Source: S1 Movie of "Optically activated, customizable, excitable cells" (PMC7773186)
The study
The authors engineer HEK293 cells as a test bed for screening fluorescent calcium and voltage sensors. Viruses deliver bPAC, an enzyme that makes cAMP when hit by blue light, together with a cAMP-gated ion channel (CNG or HCN2); other channels are added in later versions.

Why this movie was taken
It accompanies the test of the simplest version, cells with bPAC plus CNG or HCN2. The cells also express R-GECO1, a red calcium sensor (shown in grey; brighter when calcium rises), imaged by widefield with 561 nm light. Stimulation was a 20 or 30 ms blue pulse (the paper gives both). Three fields sit side by side, unlabelled; which channel each has, and when the blue pulse falls, is not stated. 100 frames; the printed clock runs from 00:00 to 33:00 with no unit, probably minutes:seconds (about 20 s per frame). Scale bar 15 µm.

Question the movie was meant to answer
How does the calcium signal behave in these cells over time, and where in the cells does any change occur?

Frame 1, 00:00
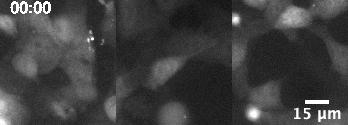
These HEK293 cells are non-excitable kidney-derived cells that have been given a light-driven route to calcium entry. Blue light switches on bPAC, which turns ATP into cAMP, and cAMP then opens CNG or HCN2 channels in the plasma membrane. From other work, an olfactory CNG channel driven by bPAC passes calcium readily (PMC6176052), whereas HCN2 carries mostly sodium and potassium and mainly depolarises the cell, so an HCN2 calcium rise would be smaller or would need another entry route. Because these channels close only as cAMP diffuses away or is broken down (PMC6176052), a millisecond pulse could produce a response lasting minutes. Pumps and exchangers then clear the calcium. The experiment asks whether this chain works, and whether calcium rises throughout each cell or only locally.

At 00:00 most cells are probably near rest, with R-GECO1 giving a dim, diffuse signal throughout their bodies and fainter in thin extensions, such as that of the spindle-shaped cell in the middle field. The brighter centre of that cell probably reflects its thicker, nucleus-containing region. A small cell on the left cluster's left edge stands out from its neighbours and may already have raised calcium, although one frame cannot separate this from sensor expression or thickness. The few very bright, compact, round cells may be stressed, calcium-loaded or simply thick.

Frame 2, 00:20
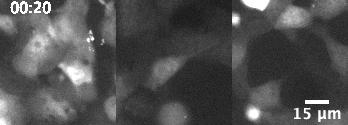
Calcium has risen together in most cells of the left field within one 20 s interval, while the middle field stays at rest and only one cell responds in the right. About half of the left field brightens. An angular cell goes from barely distinguishable to the brightest in its cluster, a neighbour roughly doubles its signal, and cells along the lower and right edges rise too. In the right field, a cell at the upper edge jumps to saturation while the cell beside it hardly changes.

The rise fills the angular cell out to its pointed corner, so calcium has probably spread through cytoplasm and nucleus. The neighbour brightens around a small dim spot, perhaps a nucleolus or vacuole that excludes R-GECO1.

Such a shared rise would fit a recent blue pulse opening cAMP-gated channels, with unequal responses reflecting uneven delivery of bPAC or channel, but the pulse time is not shown. R-GECO1 itself brightens under blue light and relaxes within about a second (PMC3586699); sensor-bearing cells in the middle field do not brighten in proportion to their signal, so that alone is unlikely. All fields, including cell-free areas, also step up by the same small amount, which is not calcium. Spontaneous store release remains possible.

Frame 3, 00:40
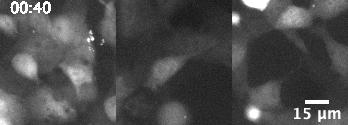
Calcium is now rising and falling in different cells at different times. In the left field, the neighbour with the small dim spot falls almost to the level of the surrounding cells within 20 s, and the angular cell dims but stays elevated. Meanwhile a teardrop-shaped cell, lying beside or over the lower end of that fading neighbour, lights up throughout its body. In the right field, a slender process below the upper cells becomes visible, suggesting calcium has risen there, while the saturated cell stays bright. The middle field remains quiet.

The rapid falls show that these cells clear calcium efficiently, probably through SERCA and plasma-membrane pumps. Such brief, staggered transients weaken the idea of one shared, sustained influx through cAMP-gated channels. Each cell may instead reach a threshold for store release at its own time, with or without cAMP-driven entry. Spread from one cell to the next is possible but not shown.

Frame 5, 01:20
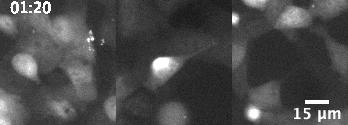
Calcium now surges in the middle field, in a restricted part of the spindle-shaped cell. That cell brightens slightly by 01:00, mostly near the base of its long process; by 01:20 the opposite upper part of its body is saturated, while the lower end and the base of the process have not brightened at all. The bright region is roughly nucleus-sized and sharply bounded. Free calcium would normally even out within seconds, so a passing wave caught mid-cell, a calcium- or sensor-rich nucleus, or a second cell lying over the first could all explain it.

Elsewhere calcium rises and falls out of step. In the left field, the angular cell and one at the right edge fall close to their surroundings by 01:00, but the angular cell rises again, more weakly, by 01:20. The teardrop-shaped cell dips and then recovers. In the right field, the slender process fades within 20 s and the saturated cell dims gradually. The angular cell's second rise, a minute after the first, fits repeated store release and refilling, and the staggered timing favours cell-by-cell triggering over one shared influx.

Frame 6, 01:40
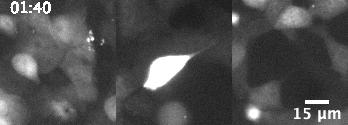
Calcium has now flooded the whole body of the spindle-shaped cell. The lower end and the base of the long process, both dim 20 s ago, have saturated along with the upper part, and the outline matches the resting cell. This favours a calcium wave caught partway at 01:20 and makes a purely nuclear signal or a separate overlying cell less likely. In other cells, such waves spread as calcium-triggered release from the ER, often through IP3 receptors, crossing a cell of this size (about 35 µm) in seconds. Continued entry through cAMP-gated channels could add to the rise or trigger it. Saturation hides any remaining gradient or nuclear difference. The outer process is still faint, perhaps simply because it is thin.

The round cell below does not respond, so the surge has not visibly spread to it. In the left field, a cell in the right-hand cluster returns towards its surroundings, while the teardrop-shaped cell stays elevated. The right field is nearly steady.

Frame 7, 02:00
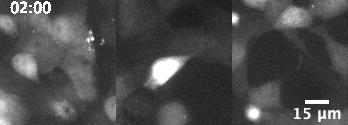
The spindle-shaped cell now partly lowers its calcium, with its ends falling first. Within 20 s its lower end and the base of its long process drop out of saturation, although both stay well above their earlier level, while a broad central region stays saturated. Thin ends have more membrane per volume, so pumps and exchangers can probably empty them faster. The nucleus, which loses calcium mainly through its pores to the cytoplasm, may lag. The thick centre would also stay saturated longest even if calcium fell evenly everywhere.

Thickness can account for this fall but not for the rise: at 01:20 the lower end and process base had not brightened at all beside a saturated region, so that rise was truly regional, either a wave caught partway or nearly confined to the nuclear region.

In the right field, the slender process below the upper cells brightens again after fading earlier, with a fainter thread now visible beyond it, suggesting a second calcium rise there. Such repetition fits store release and refilling, possibly sustained by cAMP-gated entry. The teardrop-shaped cell declines only slightly.

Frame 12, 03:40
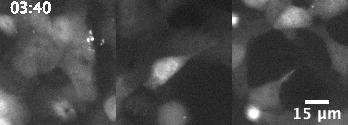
Calcium is now oscillating in the left field's teardrop-shaped cell: it rises at 02:20, drops at 02:40, saturates by 03:00-03:20, then falls almost to its surroundings by 03:40. Loss of most of the signal within 20 s indicates vigorous clearance. Repeated whole-cell spikes fit cycles of IP3-receptor release and SERCA refilling, although 20 s sampling may miss or merge spikes. The angular cell in the right-hand cluster brightens at 02:20 for the third time, after 00:20 and 01:20, now most strongly at its pointed corner. Rises about a minute apart suggest an oscillator of its own, with this one perhaps partly local.

The spindle-shaped cell behaves differently. After its partial fall at 02:00, its saturated region widens again at 02:20, then shrinks slowly and is gone by 03:40. Such a plateau could reflect continuing entry, through cAMP-gated or store-operated channels, but neither is shown.

In the right field, a thin process on the lower cell lights up at 03:40 while its body barely changes. A calcium rise in an existing process is likelier than more than 13 µm of growth in 20 s, and suggests a locally confined signal.

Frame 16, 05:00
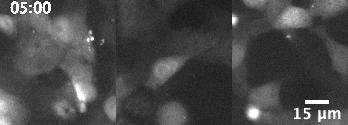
Calcium is rising again in the left field, this time in a cell that had been quiet. At the lower tip of the right-hand cluster, just below the angular cell, a small bright spot shows on the margin at 04:20-04:40. By 05:00 a strip of about 13 µm beside it saturates and a small bead just beyond lights up, while the angular cell above brightens modestly, partly perhaps from blurred light. The spot may mark where store release began, with the strip a wave caught in transit. A thin overlapping process filling with calcium would look similar. The teardrop-shaped cell, on the other side of the cluster, stays near rest.

The spindle-shaped cell clears gradually over these 80 s, without the teardrop-shaped cell's abrupt falls, probably because some entry continues or its clearance is slower.

In the right field, the lower cell's process fades by 04:00 with its body unchanged, which fits a brief, confined calcium rise, although retraction is possible. A spot brightens at 05:00 below the upper cells, near the process that flashed earlier, so local signals continue there.

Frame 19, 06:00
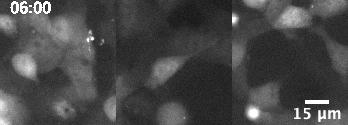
Calcium release is moving among separate compartments and cells in the left field. At the lower tip of the right-hand cluster, the strip and bead lose their signal by 05:20 while the adjoining rounded tip, about 11 µm across, saturates. By 05:40 only a small spot remains on its margin, and by 06:00 the tip matches its surroundings. The tip's release and reuptake are therefore complete within about 60 s of the strip appearing. The bead lay outside the tip's outline, which makes an overlapping process a likely contributor to the earlier strip, although that process could also have pulled in. The lingering spot lies at the earlier marginal bright spot and may be a favoured release site.

At 06:00 the teardrop-shaped cell on the cluster's left edge, quiet since 03:40, lights up again across its whole body to its pointed end. Cells between it and the tip stay dim, so independent triggering fits better than cell-to-cell spread.

The spindle-shaped cell stays moderately bright without a new surge. The right field's spot has almost gone by 05:20, another brief local event.

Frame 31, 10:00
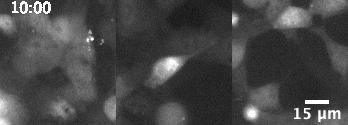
Calcium is being used at two scales: whole-cell spikes and signals confined to thin processes. In the left field, the teardrop-shaped cell saturates by 06:20, right out to its pointed end, and falls to its surroundings by 07:20, so its pumps cleared this spike within about 40 s. As it falls, the angular cell spikes at 07:00 and is back at rest 20 s later.

In the right field, a process about 20 µm long becomes visible at 08:00, running from a corner of the lower cell, along the line that lit at 03:40, while the body does not change. Recurrence in one place favours calcium filling an existing process over growth. At 08:20 a spot below the upper cells flashes, arrowed by the authors, where one flashed at 05:00; at 08:40 only the process's outer part is visible, and by 09:20 that is gone too. The upper-edge cell climbs over about three minutes to saturation by 09:00, then clears within 40 s, a much slower response.

At 10:00 the spindle-shaped cell surges again, this time brightest near its long process, the side opposite the first surge. Store refilling or fluctuating entry could explain the gap of over six minutes since it last cleared.

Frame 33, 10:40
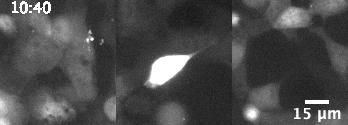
The spindle-shaped cell builds a second whole-cell calcium surge over about 40 s, spreading from the side of its long process. At 10:00 its signal is strongest near the process base. By 10:20 the body from there to its middle saturates while the lower end lags, and by 10:40 saturation reaches all but the extreme lower tip. The first surge began at the opposite side of the body and then filled the cell within 20 s, so the thick centre is not simply crossing the saturation limit first each time: the two surges start in different places. A slow regional spread from a local source fits better, driven by entry through cAMP-gated or store-operated channels or by ER release. Reaching the far end took tens of seconds, longer than the seconds-long waves known in other cells, so calcium may also be rising gradually everywhere. The round cell below again stays unchanged.

In the left field, a cell near the lower edge brightens by 10:20 over a wider area and remains bright at 10:40. Several small dim spots stand out within it, probably vacuoles that exclude R-GECO1. The right field stays quiet, so triggering still appears to be cell by cell.

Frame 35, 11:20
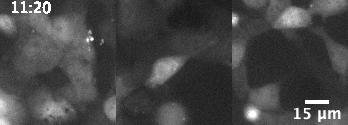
The spindle-shaped cell ends its second surge quickly, with calcium entry or release now outpaced by pumps and exchangers. At 11:00 its margins and the base of the long process have dropped out of saturation, and by 11:20 the whole body is only moderately bright, its thick centre slightly brighter than the ends. The first surge stayed saturated for about two minutes, but this one lasted under one. The cell can therefore clear calcium fast, so its slow decline after the first surge more likely reflected continuing entry than weak pumps, as I had also suggested at 05:00. Less entry or a smaller store load could explain the shorter second surge.

Recovery is not simply ends first: at 11:00 a saturated strip still reaches from the centre into the lower end, perhaps because the cell is thicker there or calcium lingers.

The vacuole-bearing cell in the left field stays elevated, while the round cell and right field barely change, so the surge remains confined to its own cell.

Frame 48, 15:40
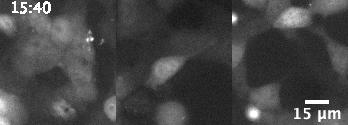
The cells are returning towards rest, with weaker calcium rises than before. In the left field, the vacuole-bearing cell's plateau, present since 10:20, ends between 12:00 and 12:20: the broad surrounding region goes dark within 20 s, while a core about 14 µm wide around the vacuole stays moderately bright and then holds steady. A plateau of almost two minutes followed by quick clearance suggests that entry or release stopped and pumps took over. The broad region may instead have been a second, overlapping cell that spiked.

The spindle-shaped cell makes a third, smaller rise in its thick centre, peaking at 13:20 and again, lower, at 14:00, then dims to 15:40. These dwindling pulses could reflect a partly depleted store or reduced entry.

Processes still signal locally. In the right field, a spot and a thin thread appear below the upper cells at 12:00 and are gone by 12:40. The spot lies where others flashed at 05:00 and 08:20, supporting a favoured site there, and the thread overlaps the outer part of the 08:00 process, so one long process may link the two. At 15:00 a short streak flashes on the margin of the left cluster's lower tip, but on the side opposite the 04:20 spot, so it is a separate site.

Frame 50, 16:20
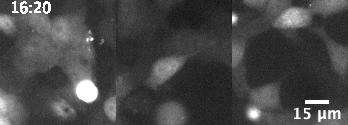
The cell at the lower tip of the left field's right-hand cluster fires a new calcium spike, which begins on one side. At 16:00 a crescent about 3 µm wide saturates along its margin, on the side facing the vacuole-bearing cell and close to the spot that preceded the 05:00 spike. The signal fades inward, and the rest of the cell is barely above rest. By 16:20 the whole rounded body, about 14 µm across, is saturated. Free calcium should even out within seconds, so the crescent is probably a young wave, begun by local entry or IP3-receptor release and carried inward by calcium-triggered ER release. A separate process pressed against the cell could also produce it.

This crescent lies within the cell's own outline, so a wave is again plausible for the 05:00 strip, though not for the outlying bead.

The faint brightening of the angular cell above falls off with distance from the tip and also covers cell-free space beside it, so it is probably blurred light. The vacuole-bearing cell, the teardrop-shaped cell and the other two fields show no new rise, so spread between cells is not evident.

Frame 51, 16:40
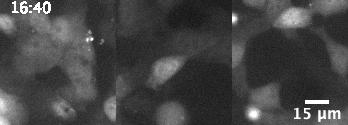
The cell at the left cluster's lower tip ends its spike within one 20 s interval, as release stops and calcium is removed faster than it enters. Its saturated body drops almost to the level of the adjoining tissue, and a dim tip still occupies roughly the same place, so loss of calcium is likelier than the cell moving away. From the first crescent at 16:00 to recovery took about 40 s, much like this tip's 05:00-06:00 episode. The lack of a plateau fits a burst of store release followed by SERCA reuptake and plasma-membrane extrusion, with little continuing entry, although cAMP-gated entry could still have triggered it. This time no marginal spot outlasts the spike.

The angular cell above loses its faint brightening in the same 20 s and is back at its earlier level, as expected if blurred light from the tip had caused it; a small calcium rise of its own is possible but not needed.

The spindle-shaped cell and right field show no clear new response, so this spike ended without visibly recruiting other cells.

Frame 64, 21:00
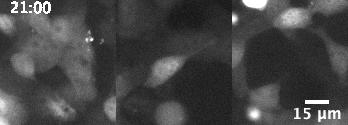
The cells pause for about two minutes, then raise calcium again in all three fields. The spindle-shaped cell signals first, and locally: at 19:00, where the authors place an arrow, an elongated patch about 7 by 3 µm in its lower end brightens almost to saturation. It persists at 19:20, fades by 19:40, returns at 20:00 and is gone by 20:20, and no whole-cell surge follows. A repeating local release or entry site that fails to recruit the rest of the cell is likely, since the patch goes and returns in one place; a calcium-filled fold or overlapping process could look similar.

In the left field, the teardrop-shaped cell brightens throughout its body by 19:40, falls almost to rest by 20:00 and climbs again to 21:00. These rises are much weaker than its early spikes. They fit repeated IP3-receptor release with reuptake between pulses, or fluctuating entry.

In the right field, the upper-edge cell that saturated at 00:20 starts to rise by 19:20, is saturated by 19:40 and still is at 21:00, while the bright cell below it hardly changes. A plateau of at least 80 s suggests continuing entry, through cAMP-gated or store-operated channels.

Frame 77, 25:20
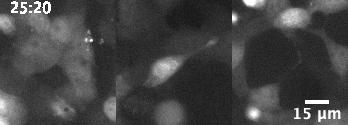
The spindle-shaped cell now raises calcium in its body and in the far end of its long process at different times. At 22:40 a body surge saturates the side near the process, as at 10:00, but it is gone by 23:00 without filling the cell. The process end then acts alone: faintly raised at 24:00, it saturates over roughly 14 µm by 24:40, tapering toward the body, and is a dim bead by 25:20. Local channel entry or ER release probably starts it. Pumps in this high-surface compartment, and dilution through the narrow neck, would keep it from raising calcium much in the body. The club shape may also mean that the end thickened, or belongs to another cell's process. The body brightens modestly by 25:20, but a link is unproven.

Brief local rises occur elsewhere: a streak near the top of the left cluster at 21:40, a spot beside the vacuole-bearing cell at 24:00, both arrowed by the authors, and at 25:20 a faint thread in the right field, where threads lit at 02:00 and 08:40. The teardrop-shaped cell recovers by 21:40. The upper-edge cell's saturated area shrinks steadily to about a quarter by 25:20 but does not vanish, so its plateau has lasted over five minutes, favouring sustained entry.

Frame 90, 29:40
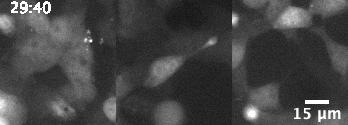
The spindle-shaped cell raises calcium in the end of its long process again while its body stays low, so the two compartments are behaving separately. The end stays faint from 26:00, falls to rest at 28:00, then brightens from 28:20 to 29:00 and stays high at 29:40, tapering toward the body. The body dims overall, with a small bump at 27:40, so the tip signal is unlikely to be spillover from it. Local channel entry or ER release probably drives the tip, with its narrow neck limiting exchange. The club returns in the same place, which fits an existing swelling refilling with calcium, though it could still belong to another cell.

In the right field, the upper-edge cell's saturated area widens again by 26:40 and holds through 29:20, so its plateau has now lasted over nine minutes. At 28:00 a thin streak, arrowed by the authors, flashes along the edge of the sheet beside the upper cells, then fades to a weak trace: another local rise. The right field's 29:40 image is the one already shown at 10:00, so the upper-edge cell's apparent sudden recovery there is not a response. The left field stays quiet.

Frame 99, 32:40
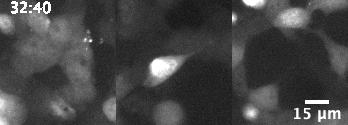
The spindle-shaped cell is raising calcium in different regions in turn. Its body brightens near the process base at 30:00, while the tip dims; by 30:20 the body's central part saturates, and by 30:40 this surge is over. The tip brightens again from 30:20, saturates by 31:20 and collapses within 20 s, while the body rises modestly. By 32:40 a sharply bounded, roughly nucleus-sized area at the opposite side of the body saturates, as at 01:20, and the tip is almost invisible. Separate sites of channel entry or ER release, with limited exchange through the narrow neck, probably explain this. Body rises thus start on either side, at 10:00, 22:40 and 30:00 near the process and at 01:20 and 32:40 away from it, which suggests at least two initiation regions, with nuclear calcium possibly adding to the second.

In the right field, the upper-edge cell is saturated from 30:00 onward, as it was at 29:20, a plateau favouring sustained entry. In the left field, the spot beside the vacuole-bearing cell recurs at 31:00, fades and brightens again at 32:00, and a streak near the top of the cluster brightens at 32:40 where one flashed at 21:40. Both suggest favoured release sites.

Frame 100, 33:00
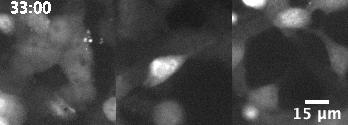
The spindle-shaped cell's last calcium rise begins to subside without having filled the cell. Within 20 s, the saturated, nucleus-sized area on the side of the body away from the long process breaks into a few bright patches, while the rest of the body stays moderately bright and the process stays faint. At 01:20-01:40 a similar regional rise filled the cell in the same time; here release or entry probably weakened first, with calcium pumped out and partly evened out through the body. The movie ends before recovery is seen. Nuclear calcium remains possible.

In the left field, a short streak brightens on the vacuole-bearing cell's margin and the streak near the top of the cluster fades. The right field's upper-edge cell remains saturated.

Over 33 min, calcium rose together once, across much of the left field at 00:20; after that, signals here were cell-by-cell spikes, plateaus and local rises, without visible spread between cells. Store release and sustained entry probably both contribute, but without the pulse time or channel identities, the movie cannot show that cAMP-gated channels drove them.

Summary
These HEK293 cells were engineered so that blue light activates bPAC, whose cAMP opens CNG or HCN2 channels; R-GECO1 reports the resulting calcium. Most left-field cells rose together at 00:20, together with one cell in the right field; afterwards cells signalled individually. In the left field, the angular cell rose at 00:20, 01:20 and 02:20 and again at 07:00; the teardrop-shaped cell, already bright at 00:00, spiked repeatedly to 03:20, again at 06:00-07:00, and weakly at 19:40-21:00; the separate cell at the lower tip spiked for under a minute at 05:00 and 16:00; and the vacuole-bearing cell held a plateau of almost two minutes from 10:20. The spindle-shaped cell surged at 01:20-03:40 and 10:00-11:20, rose less at 13:20, 22:40 and 30:20, signalled in its process end from 24:00, and rose in part of its body at 32:40. In the right field, the upper-edge cell saturated at 00:20, climbed again to 09:00, and was raised from 19:40 to the end (its apparent recovery at 29:40 is the 10:00 image repeated).

Store release and pumping probably produce the short spikes, and continued entry the plateaus. In other HEK293 cells, thin spikes can turn into broad oscillations, and calcium flux across the plasma membrane is thought to shape them (PMC12341962).

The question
The movie answers this partly. After one joint rise at 00:20, calcium rises repeatedly and out of step, as brief spikes, minutes-long plateaus and local flashes, while neighbours often stay quiet. Rises can fill a body (01:40, 10:40, 16:20), or occupy one region (01:20, 16:00, 19:00, 32:40) or a thin process (right field 03:40 and 08:00; spindle cell 24:40, 29:00). The spindle cell's body rises begin near the process (10:00, 22:40, 30:00) or on the opposite side (01:20, 32:40). Saturation, widefield blur and 20 s sampling hide exact starting points and nuclear signals. The 00:20 rise would fit a recent blue pulse, but without the pulse time, channel identities or unstimulated controls, the movie cannot show that bPAC and cAMP-gated channels caused these rises, or compare CNG with HCN2.

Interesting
1. Processes signal separately from bodies. The spindle cell's process end brightened while its body stayed low (24:40, 28:20-29:40), perhaps through local entry and a narrow neck. I am fairly confident of the separation, less of the cause or that the end belongs to this cell. Test with a membrane marker, fast confocal imaging and local calcium removal.

2. Some small sites flash repeatedly in place: beside the vacuole-bearing cell (24:00, 31:00, 32:00), at the top of the left cluster (21:40, 32:40), below the right field's upper cells (05:00, 08:20, 12:00), and near one margin of the lower tip before its spikes (04:20, 16:00). In HEK cells, small releases arise at a few immobile IP3-receptor clusters (PMC8302619), though these flashes are larger and can last tens of seconds. The recurrence is clear; clustered receptors or entry channels are a guess, since overlapping processes look similar. Test with TIRF imaging, tagged receptors and IP3-receptor block.

3. Cells differ in duration, from spikes under a minute to a rise of more than 13 minutes, without visible spread. Uneven construct expression or different entry routes could explain this. The diversity is clear, the cause uncertain. Test by tagging bPAC and channel in each cell, removing external calcium, depleting stores with thapsigargin, and omitting light.

